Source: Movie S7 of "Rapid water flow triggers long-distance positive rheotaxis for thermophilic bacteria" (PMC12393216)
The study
The authors film Thermus thermophilus HB8, a rod-shaped bacterium without flagella that moves on surfaces with type IV pili, at 70°C under a microscope. They test how cells behave with and without water flow, and compare wild type with pilus mutants.

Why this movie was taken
It belongs to a bead assay for pilus activity. Pili are not directly visible here; 200 nm fluorescent silica beads that can stick to them serve as the read-out. One wild-type cell lies horizontally on hydrophilic glass in nutrient-free buffer, in a sealed chamber without applied flow. Dark-field imaging with added blue light shows the cell and the beads. The caption says the view concerns the leading pole, but the frames given do not label it. Orange and blue triangles, added by the authors, mark individual beads, with colour sorting them by direction relative to the pole. Single panel; 0.1 s per image; printed clock 0.0 to 10.9, taken as seconds (the caption says 10.8 s). Each image appears to be repeated about three times in the file. Scale bar 3 µm.

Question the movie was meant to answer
How, if at all, do beads near the leading pole move relative to the cell over time?

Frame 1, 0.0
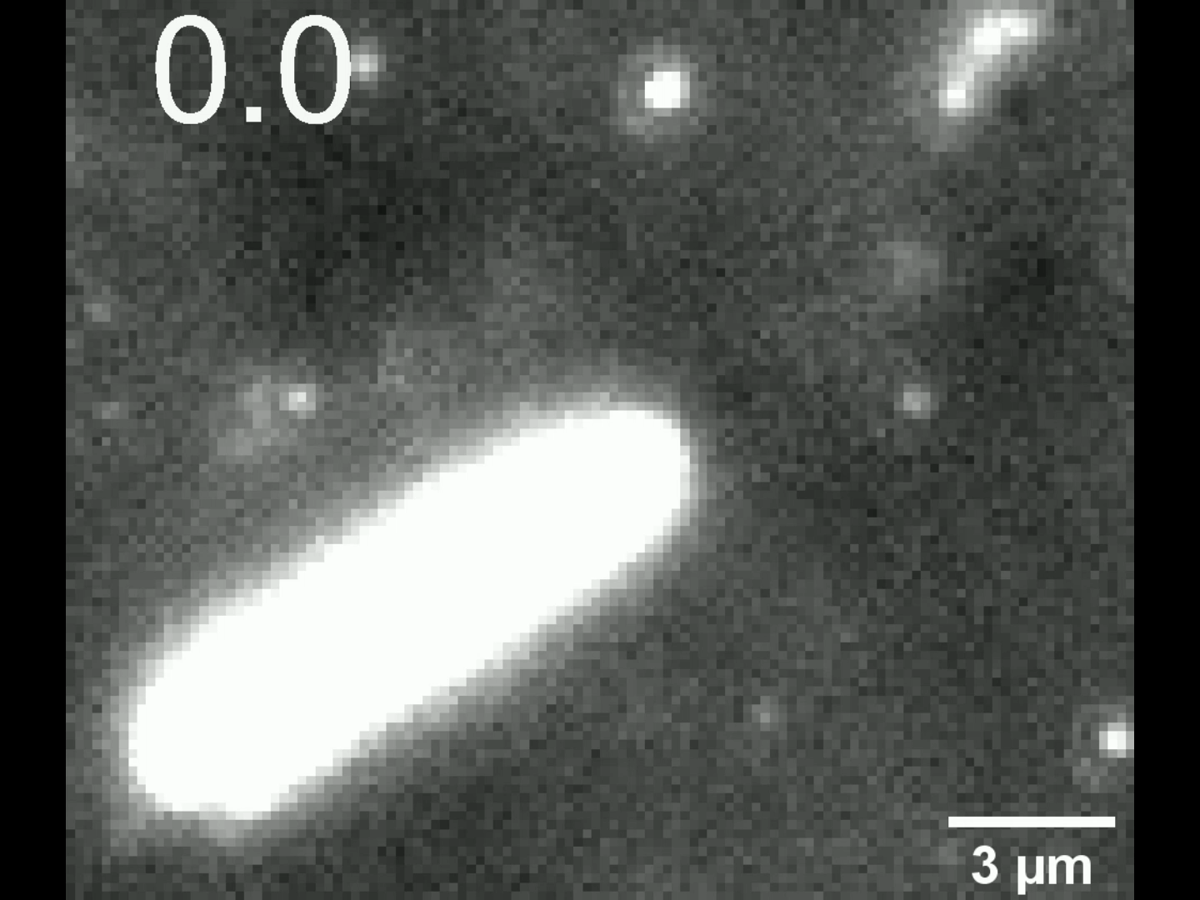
The system is one wild-type *Thermus thermophilus* rod lying on glass at 70°C, with type IV pili as its only known surface motor. In this species, as known from other work, envelope-spanning machines at the poles assemble thin filaments from pilin subunits stored in the inner membrane. The PilF ATPase powers extension, and PilT-type ATPases power disassembly at the base. A pilus whose tip or shaft holds the surface drags the cell forward as it shortens; one holding a loose particle should instead reel that particle in. The silica beads therefore act as handles on invisible filaments: inward runs would report retraction, outward runs could report extension, and jitter without direction would be Brownian motion. With no applied flow, steady drift shared by all beads would point to residual currents rather than pili.

At this moment the cell lies flat, roughly 10 µm long, though scattered light saturates its outline and exaggerates its width. Several beads or small clusters lie in the surrounding buffer, the nearest distinct one ahead of the upper pole about 4 µm away. None is evidently at that pole, and no bead is marked yet. A single image cannot show which pole leads, which beads are tethered, or whether pili are active.

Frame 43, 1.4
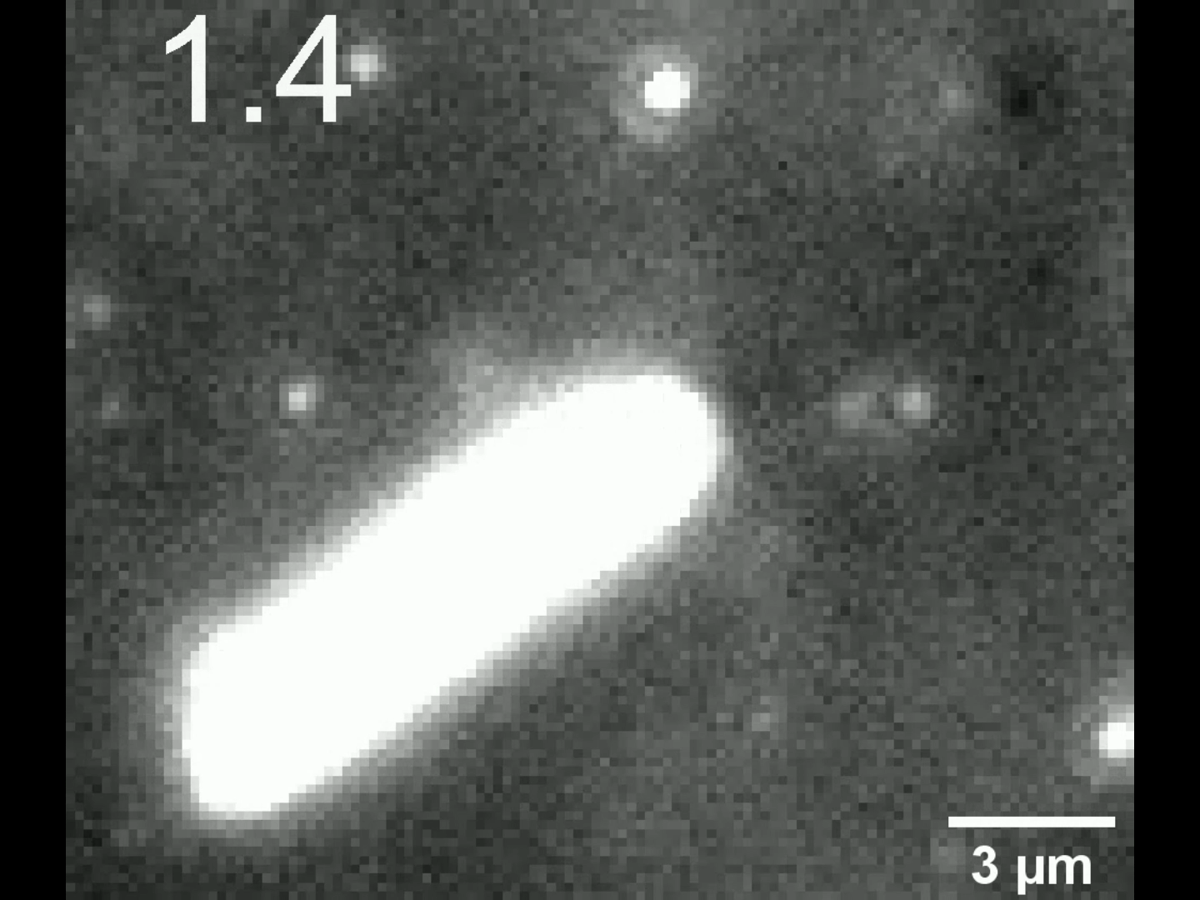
The cell is crawling toward the pole that faces the isolated bead, so that pole now leads. Both ends advance by about 0.7 µm in 1.4 s (about 0.5 µm/s) while several beads stay fixed, evidently stuck to the glass. Shared drift therefore cannot explain the travel; retraction of pili anchored ahead of the pole probably does. The bead about 4 µm ahead in my first note is one of these stuck ones.

A faint bead appears just beyond the leading pole at 0.3, and the authors mark it as outward-moving from 0.4, the mark fading by 0.8. It can be followed from sample to sample, and its gap from the pole widens almost steadily from about 1.3 to 2.5 µm by 1.4, even though the cell is following it. An extending pilus carrying the bead would produce this, and the rate, about 1.2 µm/s relative to the pole, is close to the 1 µm/s reported for pilus extension in this species [PMC12024867]. A free 200 nm bead in 70°C buffer should typically wander several micrometres in that time, whereas this one shifts only about 0.3 µm per 0.1 s, so a tether is likely. One track still cannot exclude diffusion.

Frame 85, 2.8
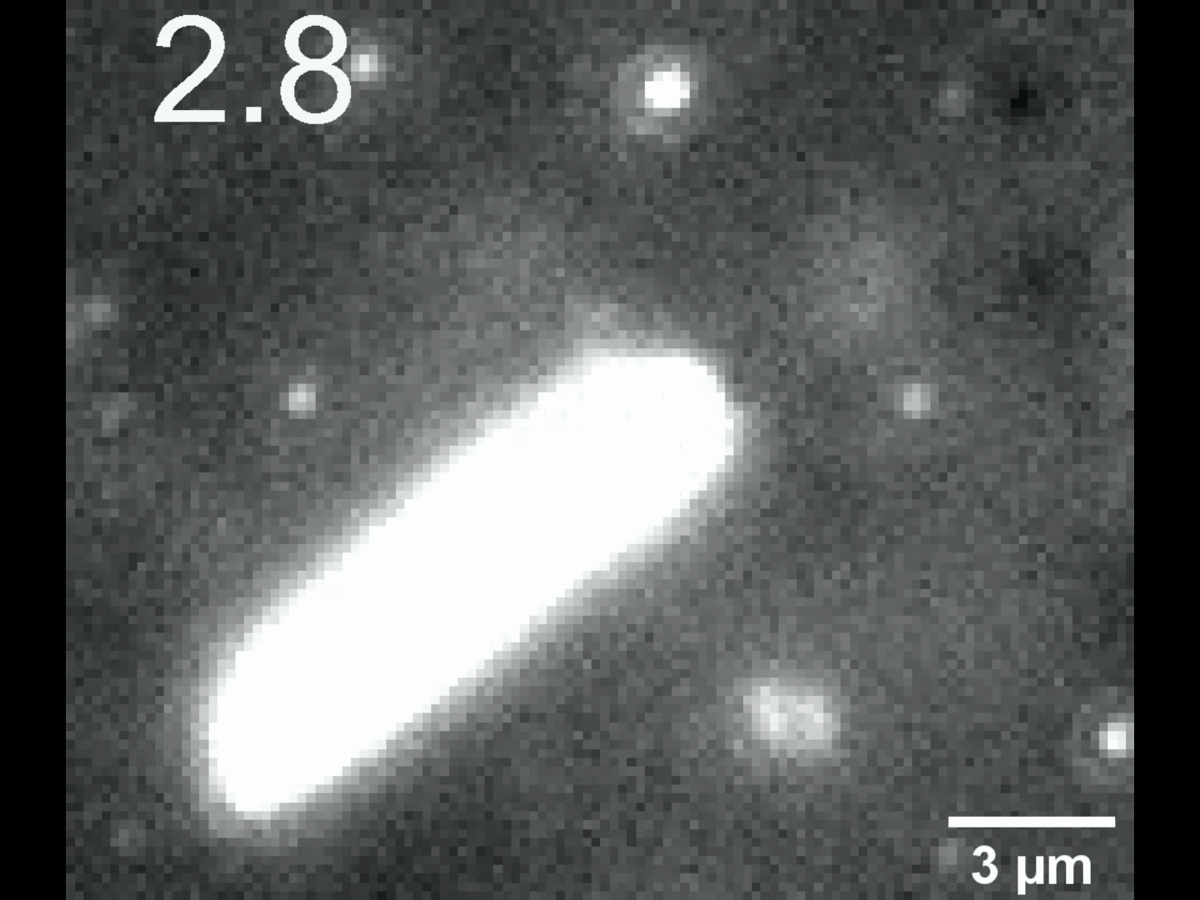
The leading pole now probably retracts a pilus with a bead attached. The bead that had moved outward, and seems to be the same one the authors now mark as inward-moving, turns back: its gap to the pole shrinks from about 2.5 µm at 1.4 to 1.9 µm at 1.6, barely changes until 1.8, then falls to about 0.6 µm by 2.1, after which the bead is no longer separate. The pole hardly advances during that last step, so the bead itself comes in, at roughly 4 µm/s. Averaged over the whole return it is nearer 2.7 µm/s, close to the 3 µm/s reported for retraction in this species [PMC12024867]. Extension followed by PilT-driven disassembly at the base would explain this out-and-back path. It strengthens the tethering idea, though diffusion could still mimic a single return.

A bead cluster beside the cell's flank offers a contrast: it zigzags by about 1 µm every 0.1 s, and sometimes 2 µm, as a free particle should.

The cell slows to about 0.3 µm/s and pivots slightly. Reeling in a loose bead gives almost no traction; only pili anchored to the glass can pull the body forward.

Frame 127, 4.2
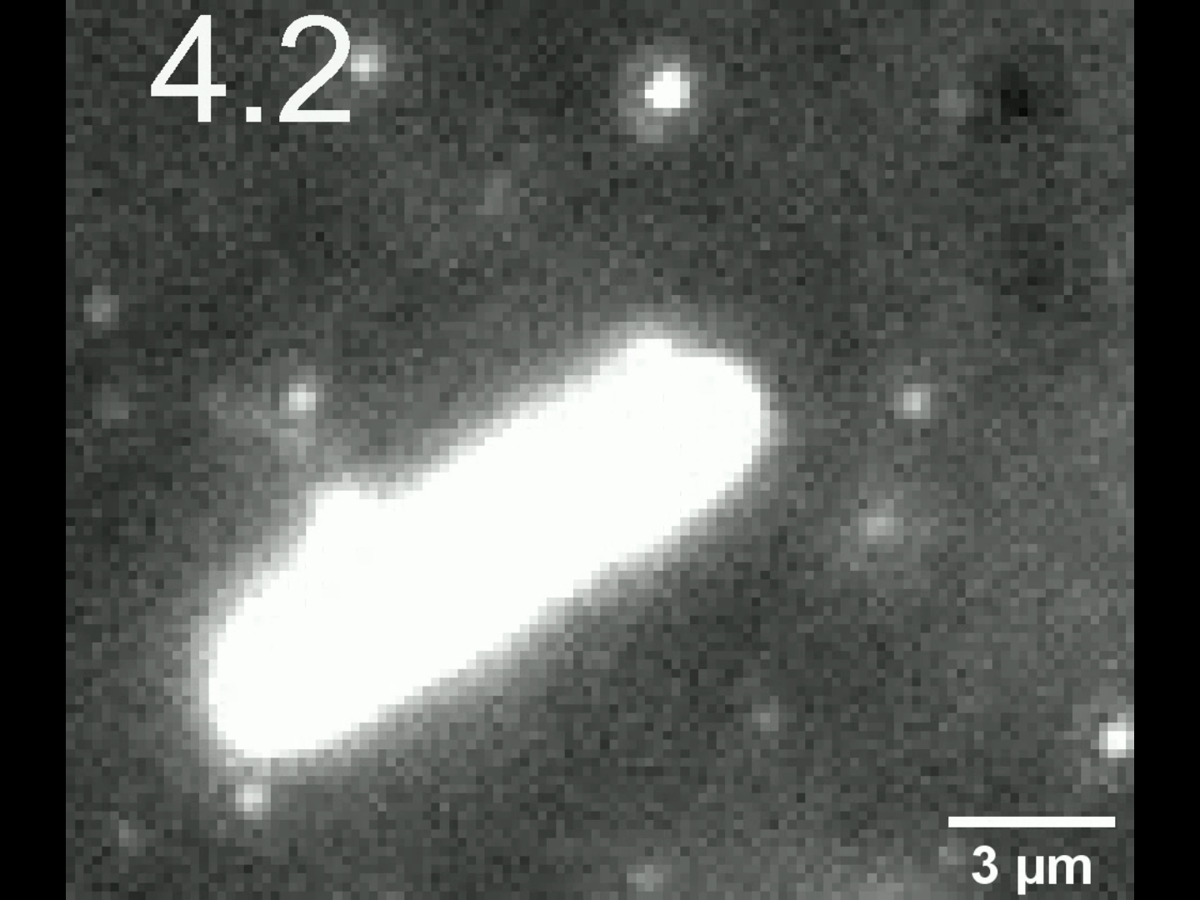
The cell is now turning more than crawling. From 2.8 to 4.2 the leading pole advances only about 0.6 µm (roughly 0.4 µm/s), while the trailing pole, mainly after 3.2, swings about 1 µm sideways, rotating the rod by some 6–8°. Stuck beads stay put, so residual flow is not carrying the cell. Pili at the leading pole probably pull on anchors off the long axis while the rear grips the glass only weakly; a sudden release of rear adhesion, or traction by pili there, could look similar.

The bead emerging behind the trailing pole is not being pushed out: it holds its position on the glass as the body swings off it.

No bead offers a convincing new retraction. A cluster nears the leading pole from 3.2 to 3.7 without reaching it; by 3.9 it is lost or about 3.5 µm away, a jump diffusion allows at 70°C. Another cluster touches and leaves the rear flank erratically.

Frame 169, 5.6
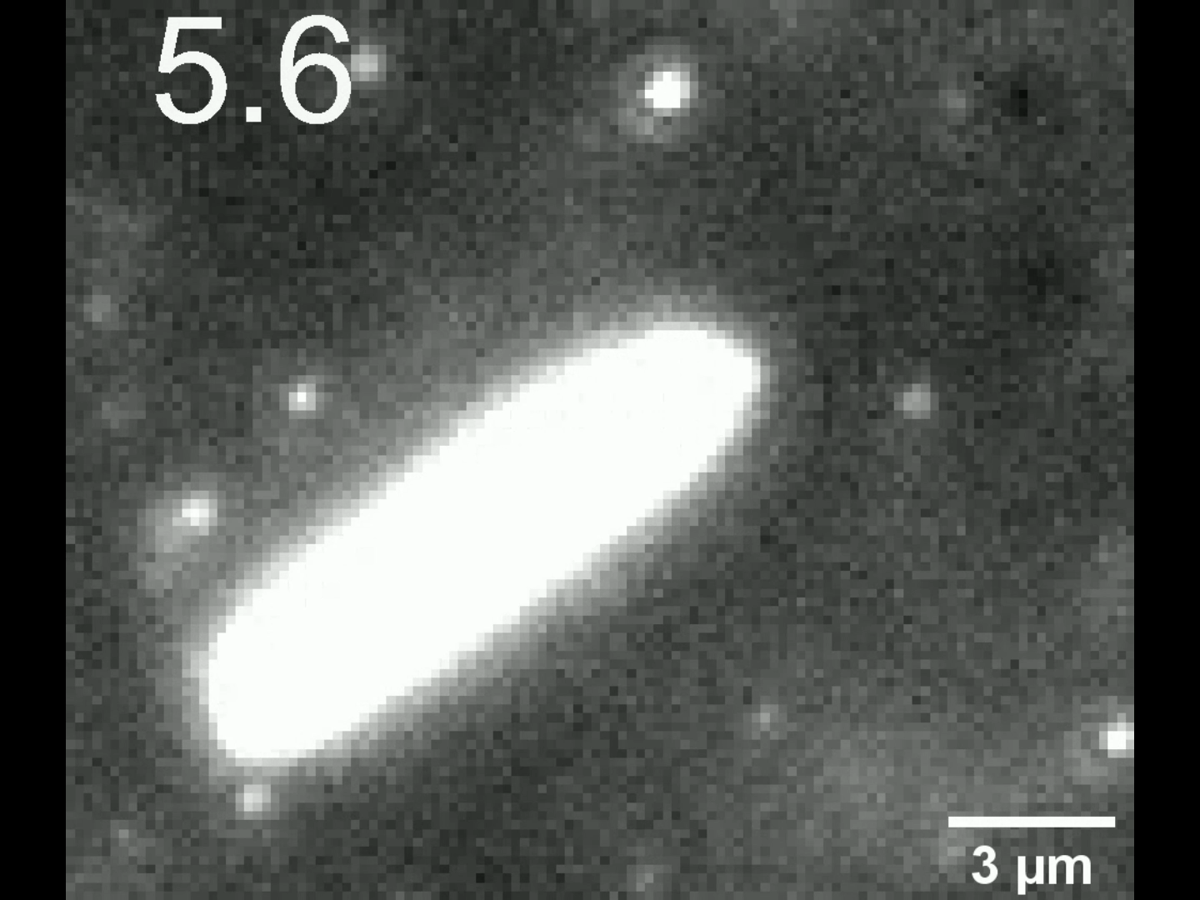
The leading pole is probably reeling in cargo again while the cell body stalls. A bead that comes to lie ahead of the pole at 4.3 stays 1.4–1.9 µm away until 4.9, shifting only about 0.4 µm per 0.1 s, less than half the steps of the free cluster seen earlier but far more than beads stuck to the glass. That restrained jitter is what a bead on an extended pilus should show. Then it and a fainter neighbour, both marked by the authors from 5.0, approach the pole together. The gap is about 1.0 µm at 5.0, 0.5 µm at 5.2, and both have merged with the pole by 5.3, an inward speed of roughly 3–4 µm/s. The pole does not advance to meet them, so the beads themselves move. Two beads converging fit retraction of one pilus carrying both, or of two pili, and make chance less likely. A single diffusing doublet could still mimic the final approach, and the fainter neighbour cannot be followed before 4.9.

The trailing pole now stays nearly fixed while the front half swings about 0.6 µm sideways. Pivoting without net crawling suggests that the rear grips the glass and any anchored pili pull obliquely.

Beside the rear flank, a cluster wanders along and away from the cell with no polar target, as free particles do.

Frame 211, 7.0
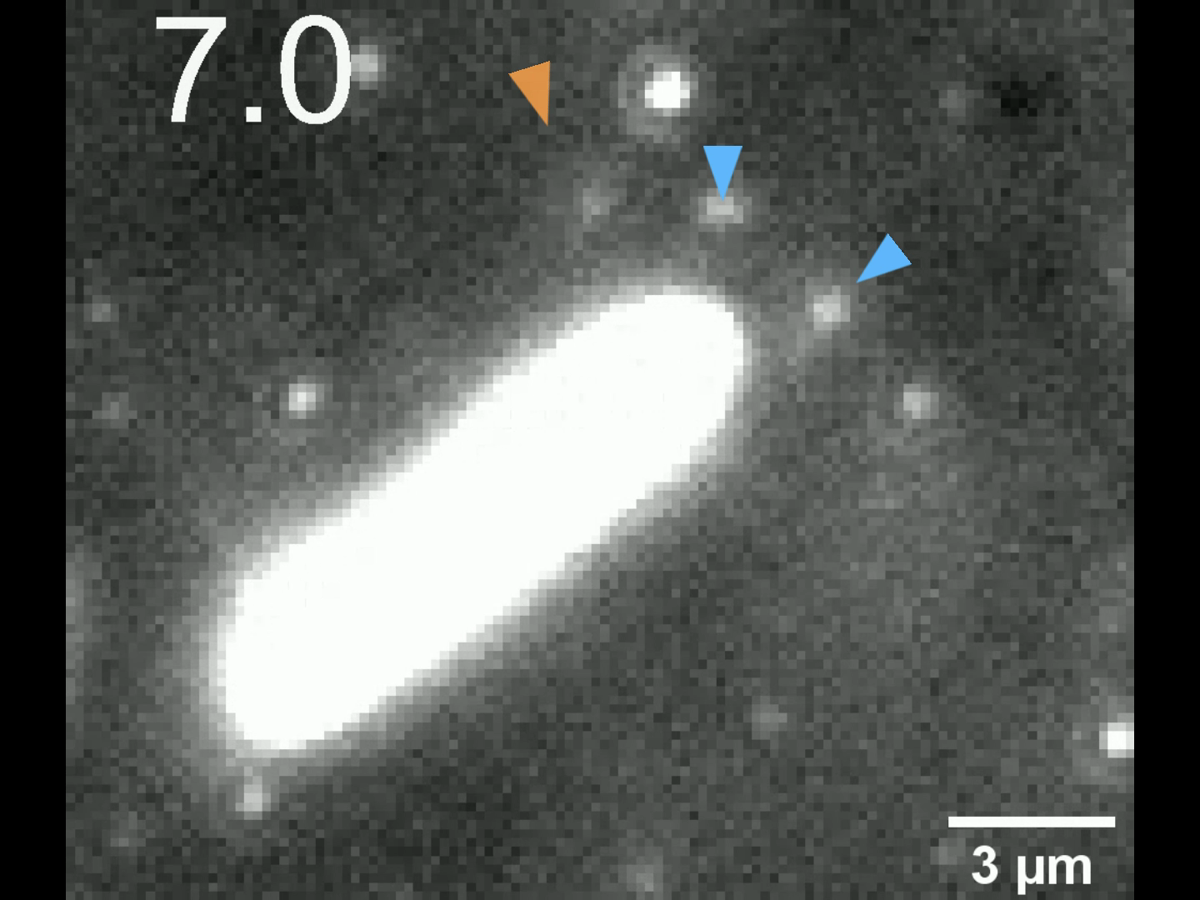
The leading pole now probably extends one pilus and begins to retract another while the body makes little headway. The beads reeled in earlier seem to stay docked at first, leaving the pole pointed until about 5.9 and rounded again by 6.1.

From 6.7 a bead about 1.1 µm beyond the pole moves steadily out to about 1.6 µm by 7.0, and the pole hardly moves between. Extension powered by PilF would carry it outward; the rate, roughly 2 µm/s, is above the 1 µm/s reported for this species [PMC12024867], so thermal motion may add to it. A second bead, marked as outward-moving from 6.7, lies about 1.7 µm off by 7.0. It probably is the cluster that touches the pole's shoulder at 6.5, slips back along the flank by 6.7 and returns past the pole by 6.9. Its steps of up to about 1.5 µm per 0.1 s suit a free particle better than a pushed one.

A third, very faint bead reverses. Marked outward until 6.6, when it is about 3.1 µm from the cell, and inward from 6.7, it comes within about 1.8 µm by 7.0, a rate near 3 µm/s. Opposite movements at one pole suggest independently working pili and argue against a shared current, though diffusion could produce any of these short steps.

The rod advances only about 0.3–0.4 µm while its front swings about 0.4 µm sideways, so traction is still weak or unbalanced.

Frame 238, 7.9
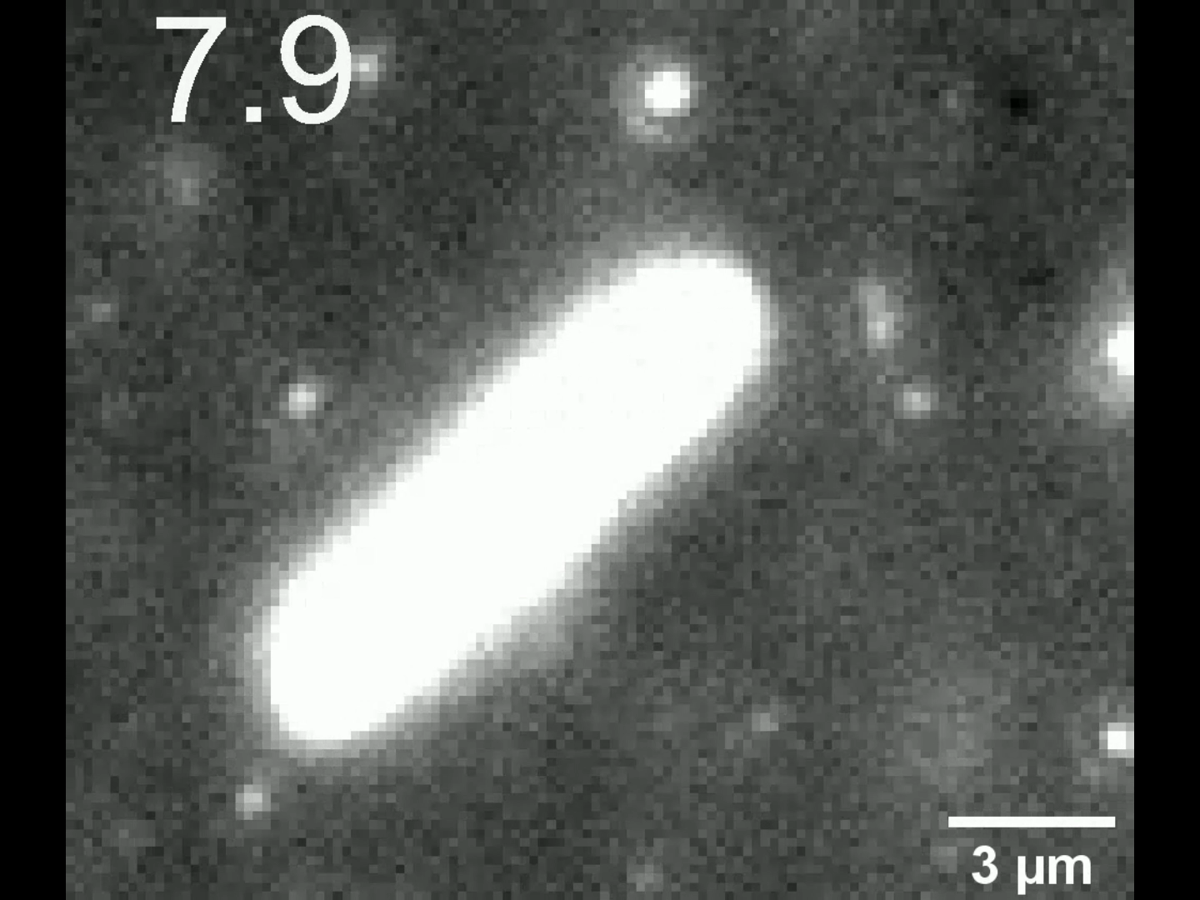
The leading pole now probably retracts one pilus while others stay extended, and the cell regains traction. The faint bead whose reversal I described continues inward: its gap falls from about 1.8 µm at 7.0 to 1.3 at 7.1 and 0.8 at 7.2, and it merges with the pole's shoulder after 7.4. Since its turn it has closed about 2.8 µm in 0.8 s, roughly 3.5 µm/s. This sustained approach matches the earlier inward runs, as expected if PilT-type disassembly draws in the load.

The other two marked beads move outward meanwhile. One blurs and is lost after 7.3, roughly 2 µm out. The other, whose steps were large until 7.0, widens its gap from about 1.7 to 2.1 µm by 7.3 and then hovers 1.8–2.1 µm away until 7.9, looking double at times. It now shifts only about 0.3 µm per 0.1 s: much less than a free bead, yet about ten times more than beads stuck to the glass. A pilus that caught it around 7.0 probably holds it.

Both poles advance about 0.6 µm (roughly 0.7 µm/s) past stuck beads as the rod turns some 5°. Pili anchored to the glass probably supply this pull, since reeling in a loose bead cannot.

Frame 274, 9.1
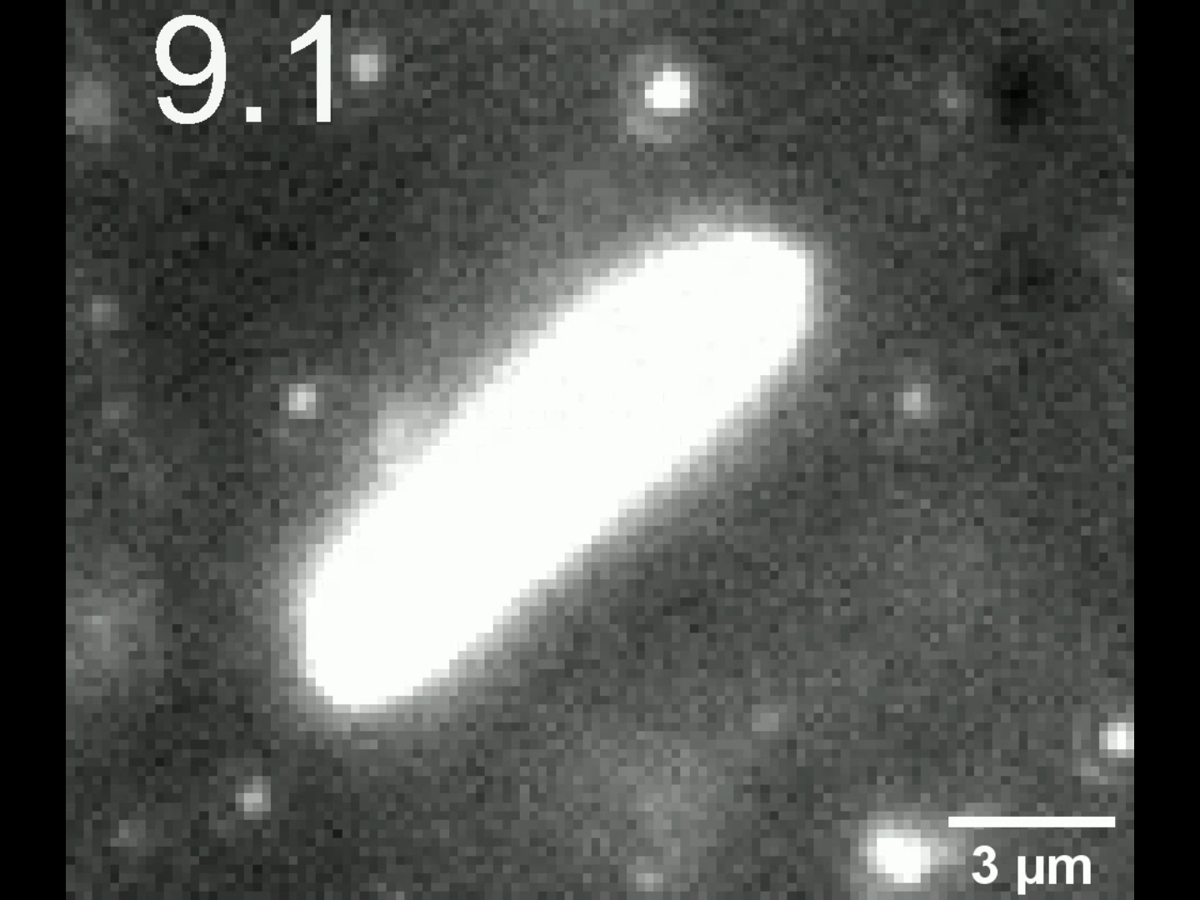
The leading pole now gives the cleanest inward run so far, probably one pilus retracting with its bead. From 7.9 to 8.1 the hovering, double-looking bead sweeps about 1.3 µm around the pole while its gap stays near 1.8–1.9 µm. Assuming it is the same bead, that swing rules out its being stuck to the glass and suits a particle pivoting on a tether of nearly constant length.

The bead then heads almost straight for the pole. Its gap falls to about 1.3 µm at 8.3 and 0.6 µm at 8.5, and it merges with the pole by 8.7. The bead itself covers ground at roughly 3 µm/s, close to earlier inward runs, with the pole adding little. Steady, directed travel is hard to get from diffusion, though not impossible over a few samples.

Meanwhile both poles advance about 0.8–1 µm past stuck beads, and crawling continues after the bead has arrived, so other pili anchored to the glass probably provide traction.

